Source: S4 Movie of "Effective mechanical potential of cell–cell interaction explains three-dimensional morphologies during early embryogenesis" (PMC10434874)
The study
The authors track nuclei in early mouse and C. elegans embryos and fit a model that treats cells as particles to the tracks, to estimate the forces between pairs of cells.

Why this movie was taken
It is the live imaging and tracking data for a mouse pre-implantation embryo at the compaction stage (about 16-32 cells); a companion movie shows the 8-cell stage. No drug treatment is mentioned for this movie. Embryos come from R26-H2B-EGFP males mated with ICR females, and were cultured at 37°C and imaged by confocal microscopy. Green is H2B-EGFP, a histone fusion that marks nuclei/chromatin; cell outlines are not labelled. Blue spheres are computer-drawn markers of detected nuclei, not a stain. Single panel: a 3D view inside a gridded box. Scale bar 20 µm. The printed clock runs from 0:00:00 to 0:00:46, but it may simply count time points; the real interval is not given in the text available.

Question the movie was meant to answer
Where are the nuclei at each time point, and how do their positions and number change, if at all, over the recording?

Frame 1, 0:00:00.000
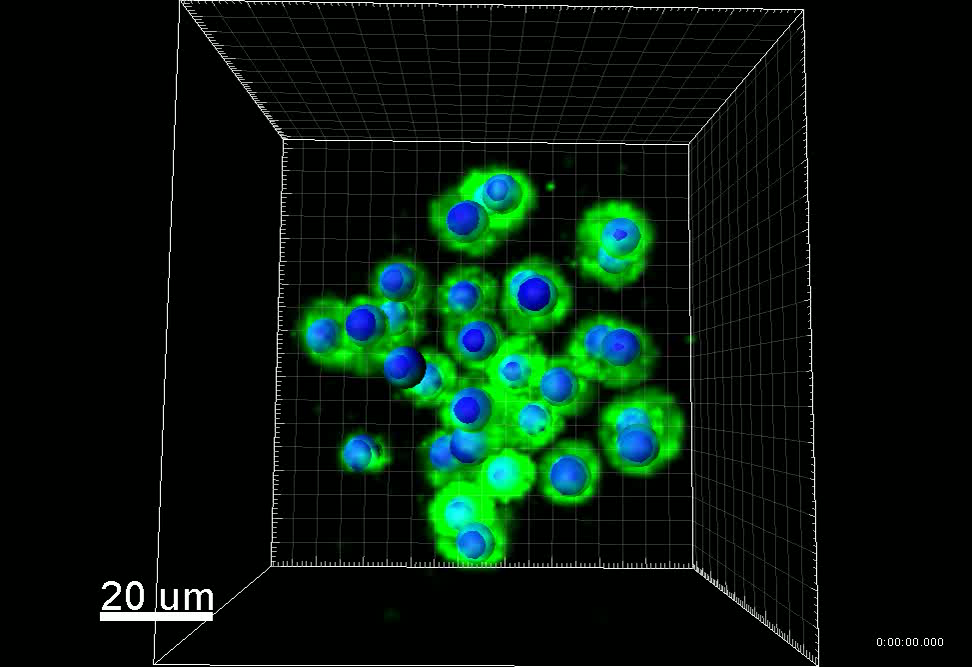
This mouse embryo is late in cleavage, when blastomeres divide without growing and the embryo remains a ball of cells inside the zona pellucida. From other work, compaction begins around the 8-cell stage (PMC8982894): E-cadherin adhesion and cortical actomyosin tension pull cells together, flattening their contacts. Later divisions and sorting place some cells inside, biased toward inner cell mass, while polarised outer cells tend toward trophectoderm. H2B-EGFP shows only the chromatin, so the dark gaps between nuclei are probably mostly unlabelled cytoplasm, and compaction itself cannot be seen here. The experiment uses nuclear positions as stand-ins for cell centres and asks which pairwise attractive and repulsive forces would account for their movements.

At the start, the embryo has 30 detected nuclei, one of them almost hidden behind a neighbour, so it is near the end of the 16-to-32-cell round; if every nucleus is a blastomere's, 14 cells have already divided and two have not. The nuclei form a cluster some 70 µm across, with some in the middle of the view as well as around its edge. Most have broad, rounded chromatin signal, suggesting interphase, though the markers hide its texture. Close pairs may be recent sisters or simply cells at different depths. One nucleus, set apart at the lower left edge, has a smaller signal; it could be condensed chromatin, a polar body or a partly masked nucleus.

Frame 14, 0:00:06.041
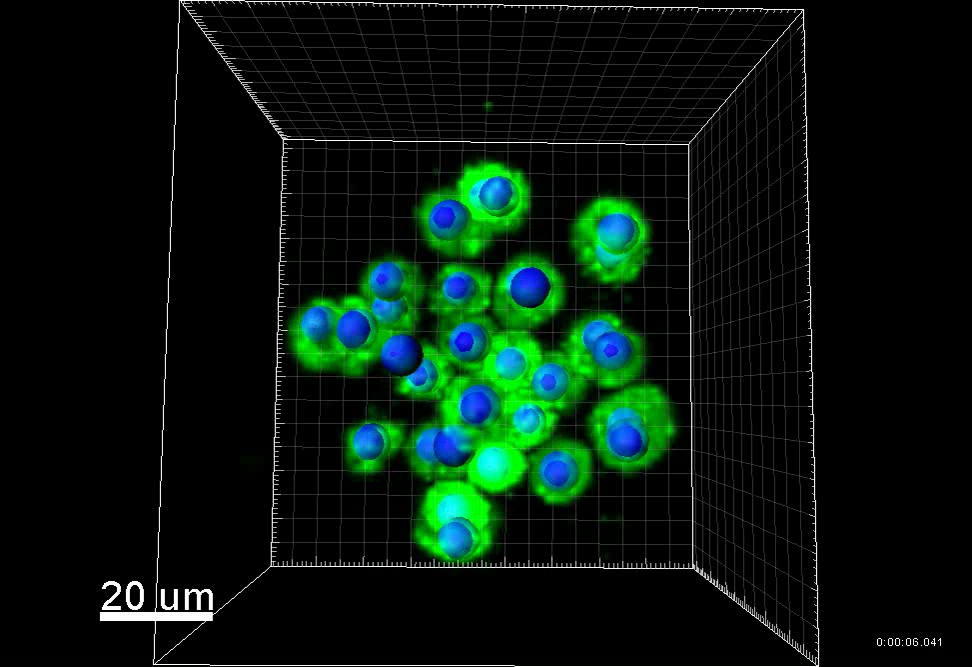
The embryo keeps its overall arrangement while individual nuclei make small moves within it. Most nuclei share a slight shift, about 1-2 µm, as if the whole embryo drifted or turned a little, and this says nothing about forces between cells. Against that shift, a few nuclei move on their own. One near the centre goes the opposite way, by roughly 3 µm relative to its neighbours. The small isolated nucleus moves a similar distance toward the main group, and the lowest nucleus slides under its bright partner. Such moves could come from blastomeres adjusting their contacts through adhesion and cortical tension, or from nuclei moving inside stationary cells; H2B cannot separate these.

No nucleus clearly divides. I see no metaphase plate or separating chromatin pair, and the few apparent count changes fit one marker hiding behind another. The isolated nucleus now has a somewhat broader chromatin signal, which makes tightly condensed chromatin less likely but does not settle its identity.

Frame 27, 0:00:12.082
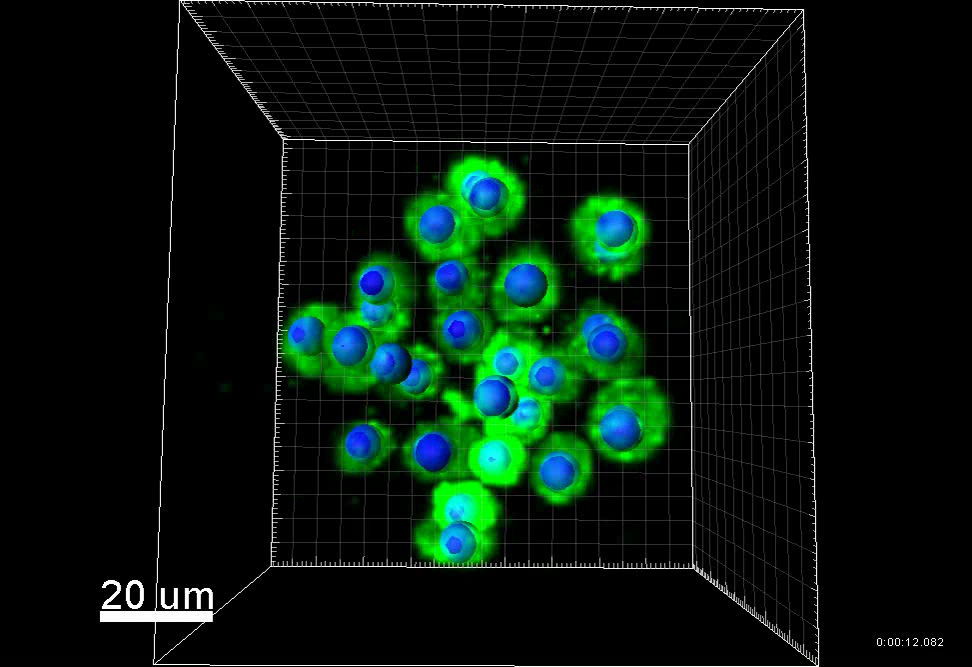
One cell near the middle of the embryo has probably entered mitosis, the first good sign of division here. At about 0:00:09 the broad H2B around the central marked nucleus brightens and becomes ragged, and its marker jumps by nearly 6 µm in a single time point, then sits on the condensed mass. From 0:00:10 a narrow chromatin lobe some 5 µm long projects from that mass and stays joined to it until 0:00:12. Condensin-driven compaction after nuclear envelope breakdown would look like this, with some chromosomes not yet gathered at the spindle equator. The lobe therefore probably belongs to the marked nucleus, although a fragment of dying chromatin is still possible, and no plate or paired sets can be made out.

The jump probably follows the detected centre onto newly concentrated chromatin, so it should not be read as a push between cells. One of two neighbouring markers below it slips behind the other. With such hidden nuclei included, 30 are still present, so no cell has been added or lost. Elsewhere the arrangement holds, although one nucleus on the left flank moves roughly 3 µm against its neighbours.

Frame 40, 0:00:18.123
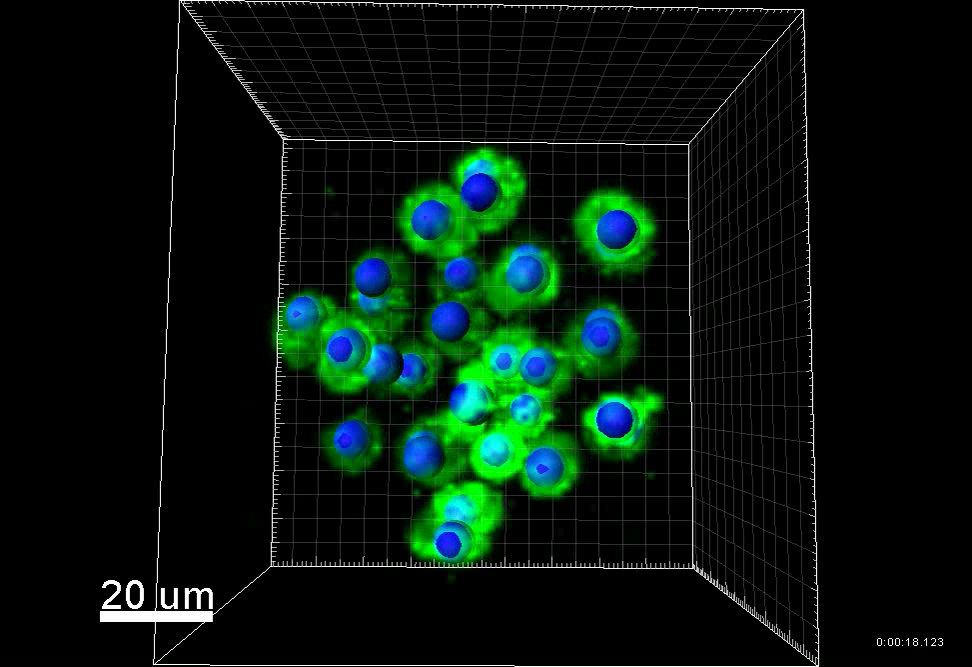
The central mitotic cell probably gathers its chromosomes into a metaphase plate, while a second nucleus, on the right flank, enters mitosis. The central cell's stray lobe becomes a rounder clump by 0:00:13-0:00:14 and rejoins the main mass by 0:00:15, as chromosome congression would do. By 0:00:17-0:00:18 the bright H2B forms an elongated band roughly 10-12 µm long across the marker, as a plate seen near edge-on would, though H2B from neighbouring nuclei blurs its ends. The marker moves about 3 µm over the same period, which could be real movement or the detected centre following the chromosomes.

The right-flank nucleus, one of the broadest in the embryo, is grainy until about 0:00:16, then by 0:00:18 contracts from roughly 14 to 11-12 µm, brightening into an uneven mass with one projecting lobe. Condensin-driven compaction would concentrate histone signal this way. Dying nuclei also condense, so a later plate or paired chromatin sets would be the test. A dimmer, deeper nucleus lies partly behind it and is a separate neighbour.

Elsewhere the arrangement holds. Thirty nuclei are present once hidden ones are included, so neither cell has yet divided.

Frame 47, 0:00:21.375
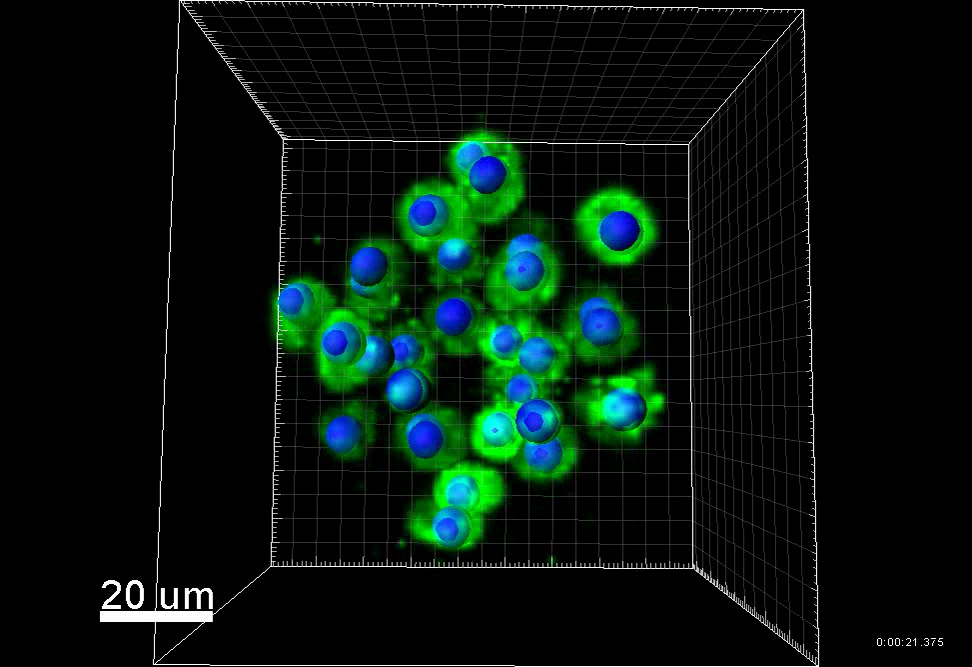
The mitotic cell near the middle of the embryo now very probably divides, the first gain of a nucleus, from 30 to 31. Where one marker sat on the band of condensed H2B, two appear by 0:00:19, about 6 µm apart in projection and on a line nearly at right angles to that band. They separate to about 11 µm by 0:00:20 and 23 µm by 0:00:21.4, and the bright chromatin between them vanishes. This fits anaphase: spindle elongation drives sister chromosomes apart from a metaphase plate, then cytokinesis and spreading of the daughters probably carry them further. Little H2B shows around either marker, as expected if the chromatin is still condensed beneath it.

The first part of this separation probably comes from the spindle inside one cell, so it should not be read as repulsion between neighbours.

The right-flank nucleus stays bright and ragged with projecting lobes, compatible with prometaphase, but shows no plate or paired sets. The embryo also begins to turn: deeper nuclei, with smaller markers, shift about 2.5-3.5 µm toward its upper side, while most nuclei nearest the viewer move less than about 0.5 µm. A ball of cells rolling would do this, whereas simple drift would move all depths alike.

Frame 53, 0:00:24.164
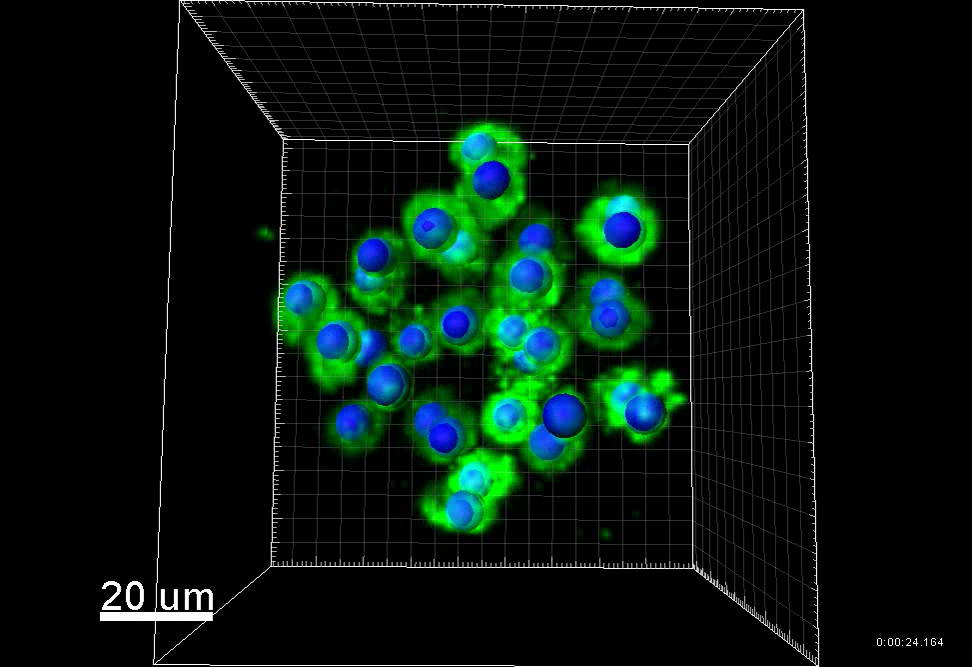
The two putative sister nuclei keep moving apart, more slowly at each step, from about 23 to 30 µm in projection. That exceeds what a spindle inside one cell would span, so the daughter cells have probably spread away from their shared boundary. Yet it is only about one blastomere diameter for an embryo this size, and somewhat less once their nearness to the viewer is allowed for, so the daughters could still touch. No other nucleus lies directly between them.

On the right flank, the mitotic nucleus remains in an early stage. Its chromatin spreads to roughly 16 µm with several lobes, but no plate or paired sets are visible, so uncongressed chromosomes in prometaphase are the likeliest reading and a dying nucleus is not excluded. The second marker beside it is probably the deeper neighbour coming out from behind, so it is no evidence of division.

The embryo keeps turning. Deeper nuclei move about 2.5-5 µm toward its upper side, while several near the viewer move up to 1.5 µm the other way. That uncovers hidden nuclei behind the upper-right and lower-left ones, and it also accounts for a deep central nucleus moving about 5 µm toward the pair above it. The total stays at 31.

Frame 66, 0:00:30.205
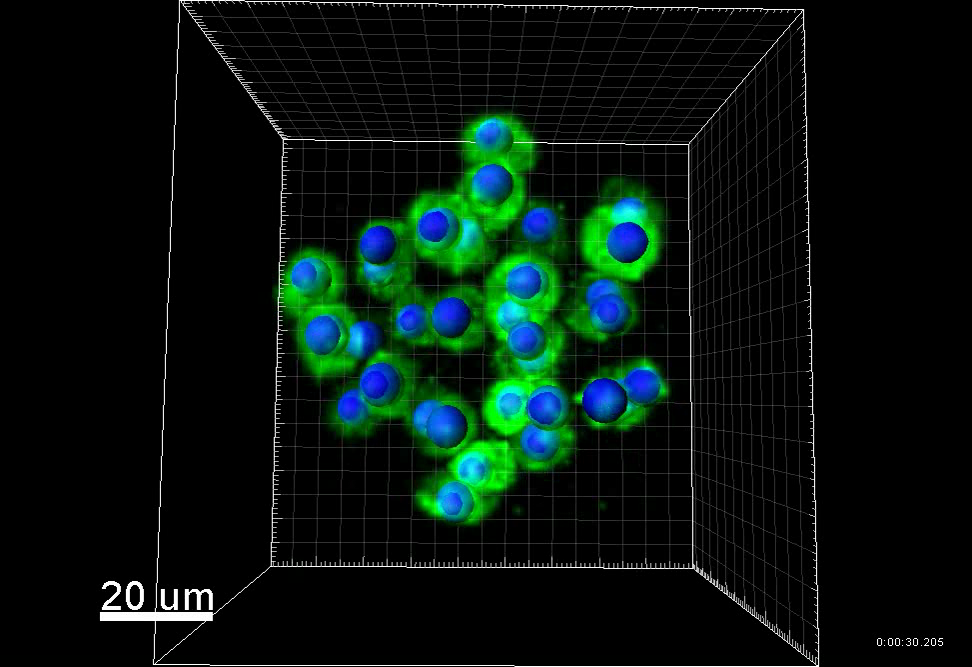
The right-flank cell now very probably completes its own chromosome segregation, taking the embryo from 31 to 32 nuclei. Its H2B stays ragged and lobed until about 0:00:28, contracts from roughly 14 to 12 µm by 0:00:29, then gives way to two nuclei about 7 µm apart in projection, with little chromatin signal around the nearer one. This order fits prometaphase, chromosome congression and anaphase, and weakens the idea of a dying nucleus, although no paired plates are resolved. The deeper neighbour that has been sliding past behind this cell now just shows between the two, so it is a third nucleus and not one of the sisters.

The earlier division's lower-central daughter is probably leaving mitosis: a wider H2B rim appears around its marker, as expected when chromatin decondenses and the nucleus re-expands. Its sister on the left side gains a broad H2B signal too. The lower-central daughter shifts roughly 2-3 µm toward its bright neighbour, so its outward movement has stopped and partly reversed, perhaps as cell contacts re-form.

Thirty-two is the number expected when every cell of a 16-cell embryo has divided once. Elsewhere the arrangement holds, with deeper nuclei still edging toward the embryo's upper side by about 2 µm.

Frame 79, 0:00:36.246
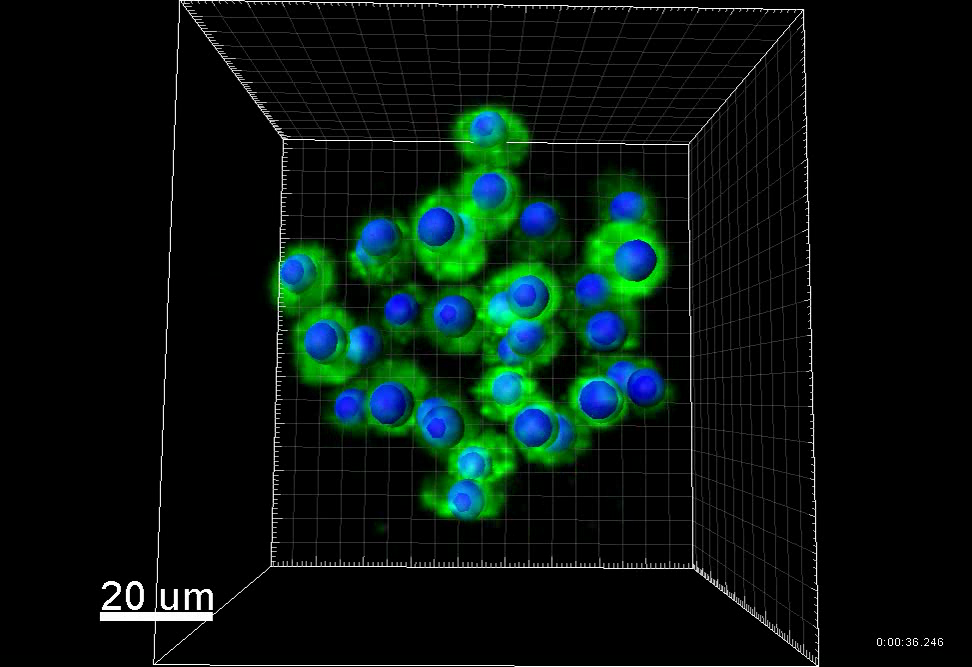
The right-flank cell has very probably finished segregating its chromosomes, and its nearer daughter is now rebuilding an interphase nucleus. A bright H2B rim appears around that nucleus by 0:00:31 and persists, as expected when chromatin decondenses and the new nuclear envelope expands. The marker now clear between it and the outer nucleus is the deeper neighbour coming fully into view, so the outer nucleus is probably the sister. The two sisters lie about 9-11 µm apart, much closer in projection than the first pair, perhaps because this division was tilted toward the viewer or left its daughters more confined.

Elsewhere, interphase-like nuclei pass over one another. Two nuclei right of centre separate from about 3 to 7 µm, while the lower-central pair slides past each other and an upper-left pair converges. These mixed directions rule out simple drift but fit continued turning: nuclei near the viewer move about 1 µm toward the embryo's lower side on average, and deep ones about 1 µm the opposite way. Small contact readjustments may add to this.

All 32 nuclei can be made out, so the 16-to-32-cell round is probably complete. The bright lower-central nucleus becomes ragged at its edge, too weak a sign to call mitosis.

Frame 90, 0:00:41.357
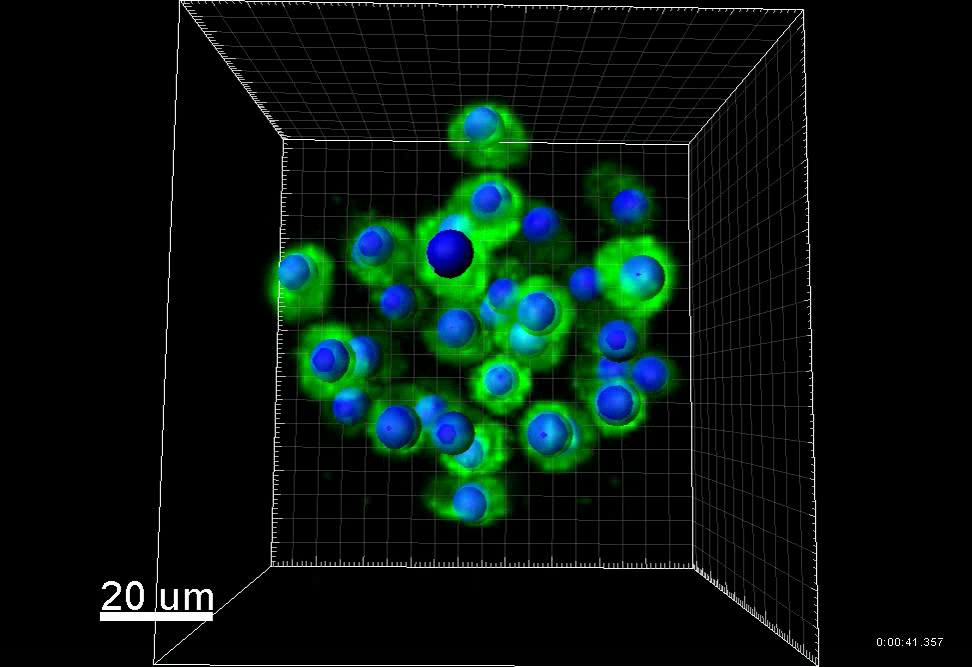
The embryo keeps turning as a whole, with no new division. Nuclei nearer the viewer, judged by their larger markers and by passing in front of others, mostly move about 2-5 µm toward the embryo's lower side, while several deeper ones shift 1-2 µm the opposite way. Depth-dependent motion like this fits a ball of cells rolling, perhaps with its zona or within it, better than many separate rearrangements.

Turning also explains the apparent separations: the large upper-central nucleus moves about 4-5 µm and uncovers one behind it, and a lower-left pair parts from roughly 2.5 to 5 µm in projection. Rigid rotation leaves true distances between cells unchanged, so it should not count as attraction or repulsion. One lower-central nucleus has meanwhile come onto the line between the first division's two daughters, at an apparently similar depth; whether its cell has really wedged between them cannot be told without cell outlines.

The nuclei still number 32. H2B remains broad or rim-like around most of them, and the bright lower-central nucleus shows no further condensation, so its ragged edge did not lead to mitosis here.

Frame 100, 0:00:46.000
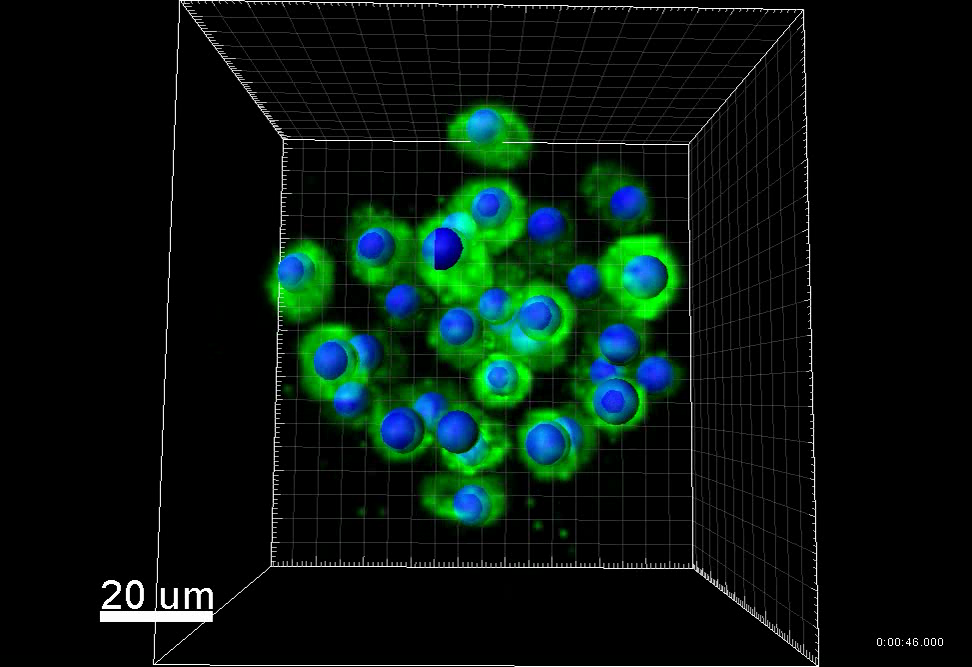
The embryo ends the recording in a quiet stretch after its two very probable divisions, with no new mitosis and no lasting rearrangement. H2B stays broad or rim-like in most nuclei, and the bright lower-central nucleus neither condenses nor splits, so these cells are probably in interphase.

The turning inferred earlier has nearly stopped: most nuclei move less than 1 µm, whatever their depth. The nearest nucleus is the exception. It moves about 2 µm toward the embryo's lower side by 0:00:43, stays there until past 0:00:44, then returns. Its marker also becomes smaller and partly covered by H2B signal, which could mean it is moving deeper, although cropping at the edge of the imaged volume may contribute. Because its neighbours do not follow, this is local jostling or a detection shift and not persistent attraction or repulsion.

The embryo holds 32 nuclei, 31 visible and one hidden behind the upper-left nucleus, against 30 at the start. That matches two divisions and no losses. The arrangement is otherwise kept, as expected if adhesion and cortical tension hold neighbours in place, which nuclei alone cannot prove.

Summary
A mouse embryo at this stage divides without growing, while E-cadherin adhesion and cortical tension, known from other work, hold its cells together. H2B-EGFP shows only chromatin, so compaction itself cannot be seen. Thirty nuclei were detected at 0:00:00. A central nucleus condensed at about 0:00:09, formed a probable metaphase plate by 0:00:17-0:00:18, and very probably entered anaphase at 0:00:19. On the right flank, chromatin condensed by 0:00:18, stayed ragged, and very probably segregated around 0:00:29-0:00:30. H2B rims then appeared around daughter nuclei, suggesting decondensation. After that no new mitosis appeared, and most nuclei looked interphase-like.

Between about 0:00:18 and 0:00:41 the embryo turned: deep nuclei moved roughly 8-17 µm toward its upper side over the whole movie, while most near ones moved about 3-7 µm the other way or hardly at all. The turning then nearly stopped. Many neighbours stayed together throughout. Turning and spindle elongation both move nuclei without any force between neighbouring cells.

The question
The movie largely answers this. Detected nuclei form one cluster about 70 µm across, turning and locally rearranging. Their number, including hidden ones, is 30 until the first division at about 0:00:19, 31 until the second at 0:00:29-0:00:30, and 32 to the end. No nucleus is lost, and the other changes in visible markers come from overlap. One viewing angle hides depth, so true distances need the 3D tracks. The image changes only once per clock unit, so the clock counts time points and real speeds stay unknown. Forces cannot be read from these frames.

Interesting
1. The first division's putative sisters parted to about 30 µm by 0:00:24, then lay about 25 µm apart in projection. That is roughly one blastomere diameter, so the daughters may simply have spread while still touching. Later, by about 0:00:41, a neighbour's nucleus lay on the line between them at a similar apparent depth, so its cell may have wedged in. Confidence is low because depth could mislead. Membrane imaging with photoconverted sister nuclei would test it.

2. The two mitotic cells were probably the last two of the 16-cell generation, since the count rose from 30 to exactly 32. They took about 10 and 12 time points from condensation to separation. The isolated nucleus is needed to reach 32, so it probably belongs to a blastomere; a polar body would also lack the paternally inherited transgene. Confidence is moderate for the count and low for duration, with two cells. Many embryos with tubulin, membrane and chromatin reporters would test it.

3. The strongest turning came between 0:00:18 and 0:00:24, just as the first cell divided. Rounding and spreading of a dividing cell at the embryo's surface might tip the whole ball inside its zona, or the timing may be chance. Confidence is low with one event. Comparing rotation with division times in many embryos, with and without the zona, would test it.

